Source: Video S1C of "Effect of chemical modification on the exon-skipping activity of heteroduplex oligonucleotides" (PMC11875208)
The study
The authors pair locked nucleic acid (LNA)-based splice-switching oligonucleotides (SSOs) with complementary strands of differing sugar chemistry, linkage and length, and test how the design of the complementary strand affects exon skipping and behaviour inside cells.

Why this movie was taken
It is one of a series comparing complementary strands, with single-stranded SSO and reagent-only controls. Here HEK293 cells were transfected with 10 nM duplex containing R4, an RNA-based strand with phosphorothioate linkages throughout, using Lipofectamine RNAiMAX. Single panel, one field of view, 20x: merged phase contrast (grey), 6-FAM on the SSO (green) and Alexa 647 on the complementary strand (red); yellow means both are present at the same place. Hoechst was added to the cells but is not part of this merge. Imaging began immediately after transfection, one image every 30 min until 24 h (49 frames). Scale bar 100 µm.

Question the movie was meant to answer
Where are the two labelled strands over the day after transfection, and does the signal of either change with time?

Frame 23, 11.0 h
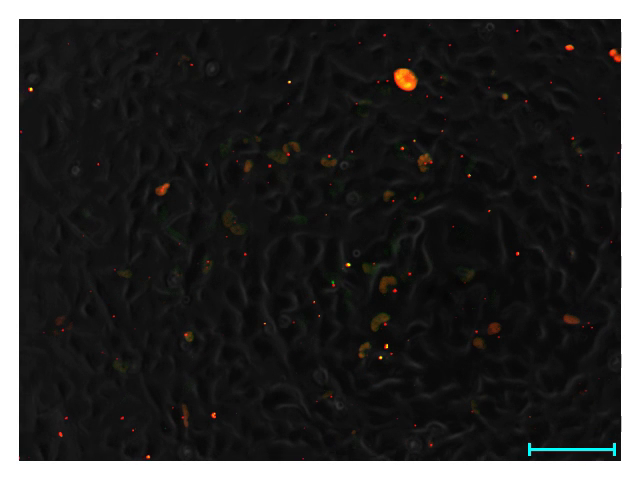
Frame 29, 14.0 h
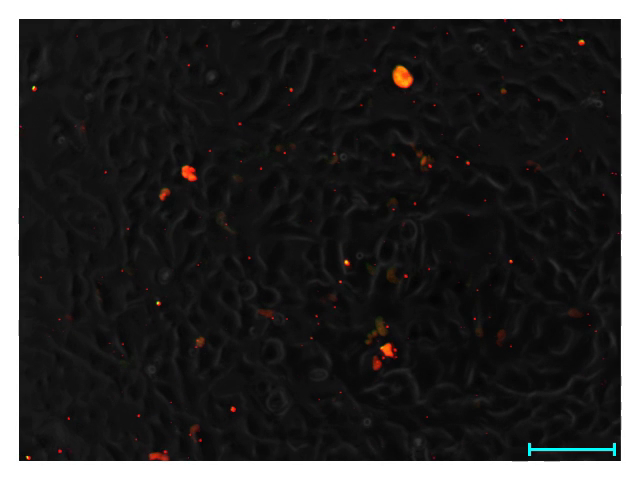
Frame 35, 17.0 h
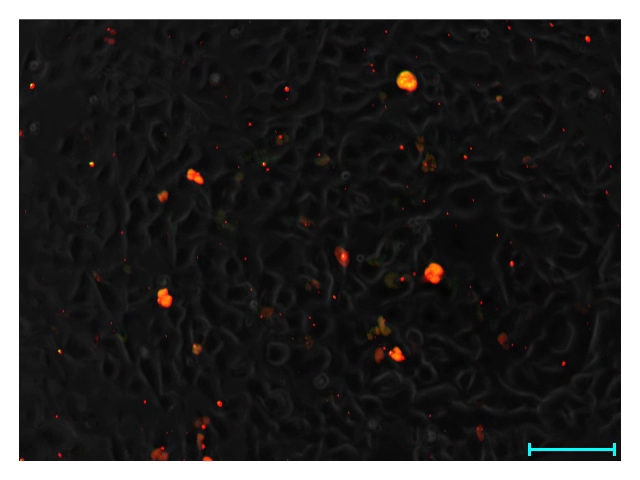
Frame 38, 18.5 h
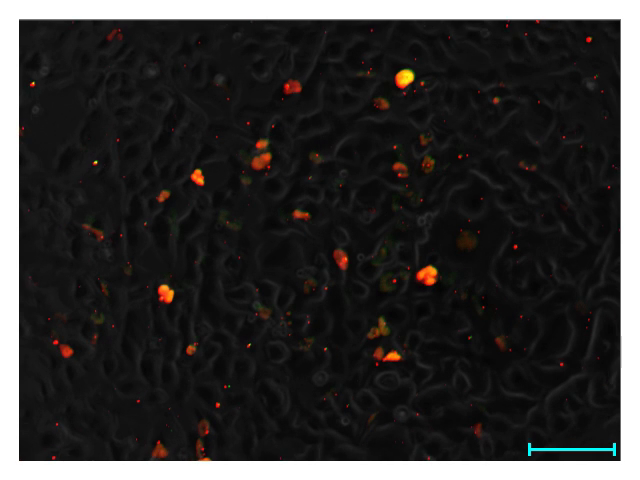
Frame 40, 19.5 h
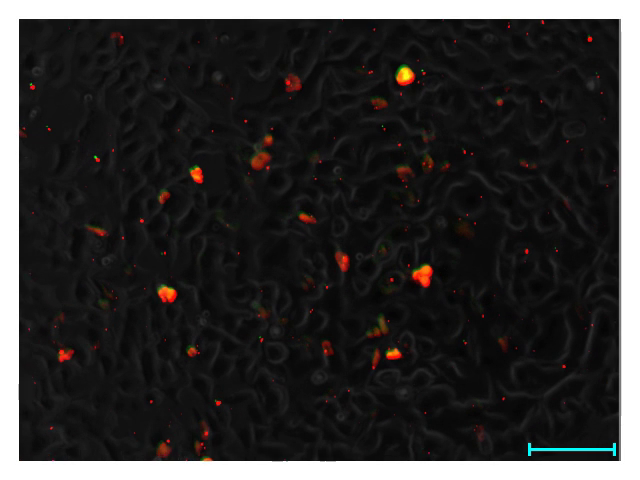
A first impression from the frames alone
A lipoplex punctum loses its SSO signal over hours, then releases an R4-rich dose that stays R4-rich. Seen: one punctum can be followed from about 10 h. It carries both labels at 10-12 h, leans toward R4 by 13-15 h and is R4-dominated by 16-17.5 h. By 18-18.5 h a lobed body at the same place is among the most R4-dominated fills in the field, and it stays so to 24 h. Known: acid dims 6-FAM, and release to neutral pH should restore it. Inference: lasting SSO poverty after release argues against acid quenching alone. The SSO or its dye may have been lost, the SSO may have separated and stayed behind, or R4 may have escaped preferentially. Weak SSO detection is an incomplete explanation, because fainter SSO-leaning remnants are visible in other cells in the same frames (18.5, 20 and 24 h). The notes treated the R4 bias mainly as early leak or weak 6-FAM and did not link it to the history of the punctum.

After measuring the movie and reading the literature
Dimming RNA dot is probably not the source
A speck of transfected oligonucleotide that slowly lost its green (SSO) signal was not replaced by the red-tinted glowing body: it stayed visible beside that body, which appeared next to a different, greener speck and had an ordinary colour for this movie, although a small release from the first speck cannot be excluded.

What could not be tested comes first. Raw channels, a pH-insensitive SSO dye, FRET and acid blockade are unavailable, so why the punctum loses green is open. One new measurement also goes against my reading: the punctum's integrated red drops by 27% around the time the lobed body appears, more than 47 of 51 other tracked puncta or so (only 3 fell further). A small release from it is therefore not excluded, though it was equally dim at 12-13.5 h with no body nearby.

The proposal was that one lipoplex punctum lost SSO signal over hours, then released an R4-rich dose. This needs punctum and body to be one object in succession. The punctum is real, and its green:red ratio falls from about 0.2 at 9.5-11 h to about 0.1 and later near zero. But punctum and body are seen together in 5 of 5 frames from 18 to 20 h, about 20 px apart. At 18.0 h the faint new body has a nearer punctum, bright in both channels, gone by 18.5 h as the body brightens. That this one supplied the body is inference.

Nor is the body unusually R4-rich. It is 13th reddest of 33 fills at 18.5 h, slightly redder than the median until 20 h, and greener than the median in all 8 later frames. The other candidate body fits no better: its punctum was red throughout and its fill is greener than most.

Colour is a weak guide to strand content here. In the paper's dye swap, R4-treated cells still look red to orange with Alexa 647 on the SSO (Fig. S3), and fluorescein brightness depends on strand state. Acid dimming is an adequate, untested account of the green loss, and lipoplexes that dwell without releasing are known.

Across four duplex movies, green-positive puncta fall more often than they rise (67 v 28 of 175), so dimming is common, with regression to the mean included. Puncta that precede filling carry more green than matched ones 30 min beforehand in 4 of 4 movies, but one hour beforehand in only 2 of 4. That lead is unverified by eye.

The nearest direct study saw heteroduplex strands separate in vesicles and leave almost together. The source paper reports persistent nuclear R4 but follows no punctum. Verdict: a real dimming dot, probably linked to the wrong body; the R4-release mechanism is not supported.

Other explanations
1) Partial release from the dimming punctum, which survives as a remnant (about 12%). For: its 27% red loss; incomplete release is known for lipid nanoparticles (PMC12217163). Against: 20 px away, peak red steady at 17.5-18.5 h (179, 193, 192), equally dim earlier without a body, and a closer dual-label punctum.
2) SSO or dye loss, or strand separation, inside the punctum (about 10% as a contributor to its dimming; overlaps the others). For: ratio falls; strands separate in early endosomes (PMC7933600). Against: in that paper both strands then leave almost together. Not separable here from acid quenching.
3) Preferential R4 escape into this body (about 5%). For: in several automated events the fill is redder than the punctum before it, e.g. 0.32-0.47 to 0.16, 0.33 to 0.11, 0.27-0.29 to 0.03. Red clipping inflates punctum ratios, so this is not decisive. Against: this body's ratio is ordinary. With dyes swapped, R4 fills still look red to orange (Fig. S3), so colour is partly dye weighting.
4) Channel offset or focus: explains fringes and scatter, including the dim frame 36, not the coexistence.
5) Field-wide FAM bleaching: not excluded as a contributor, since green-positive puncta fall more often than rise, though regression to the mean also predicts this; the most loaded cell becomes yellower, not redder.

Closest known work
Nearest: PMC7933600 (opened, passages): heteroduplex gapmers followed at 30 s with FRET; strands separate in vesicles and both are released almost at once, with more antisense strand in nuclei and more complement in lysosomes. Same technology and question; differs in oligo, dyes and direct view of release. Nothing established is left as new by this finding.
PMC4482072 (opened, passages): siRNA lipoplexes show burst release, or lose integrity on long dwelling without release; the latter resembles this punctum.
PMC12217163 (opened, passages): only a small fraction of RNA leaves damaged endosomes.
PMC8982050 (opened, passages): fluorescein brightness depends on strand state and nearby guanine.
PMC9968291 (search only, not opened): quantifies single siRNA release events.

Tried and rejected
Channel registration failed once on a software argument and was redone. A check returned no output and was rerun as a check. Alternative body at (379,103): rejected as the described object. My first report said its site had no visible long-lived punctum and that the tracked punctum's red was unchanged; a check corrects both. General green loss: medians over all tracks are -0.01 to -0.02, but among green-positive tracks they are +0.01 (R4), -0.06 (R6), -0.05 (R5), -0.02 (R2). The looser precursor comparison was replaced by the stricter one. Not possible here: raw channels, FRET, bafilomycin, a pH-insensitive SSO dye, Hoechst for this field over time.

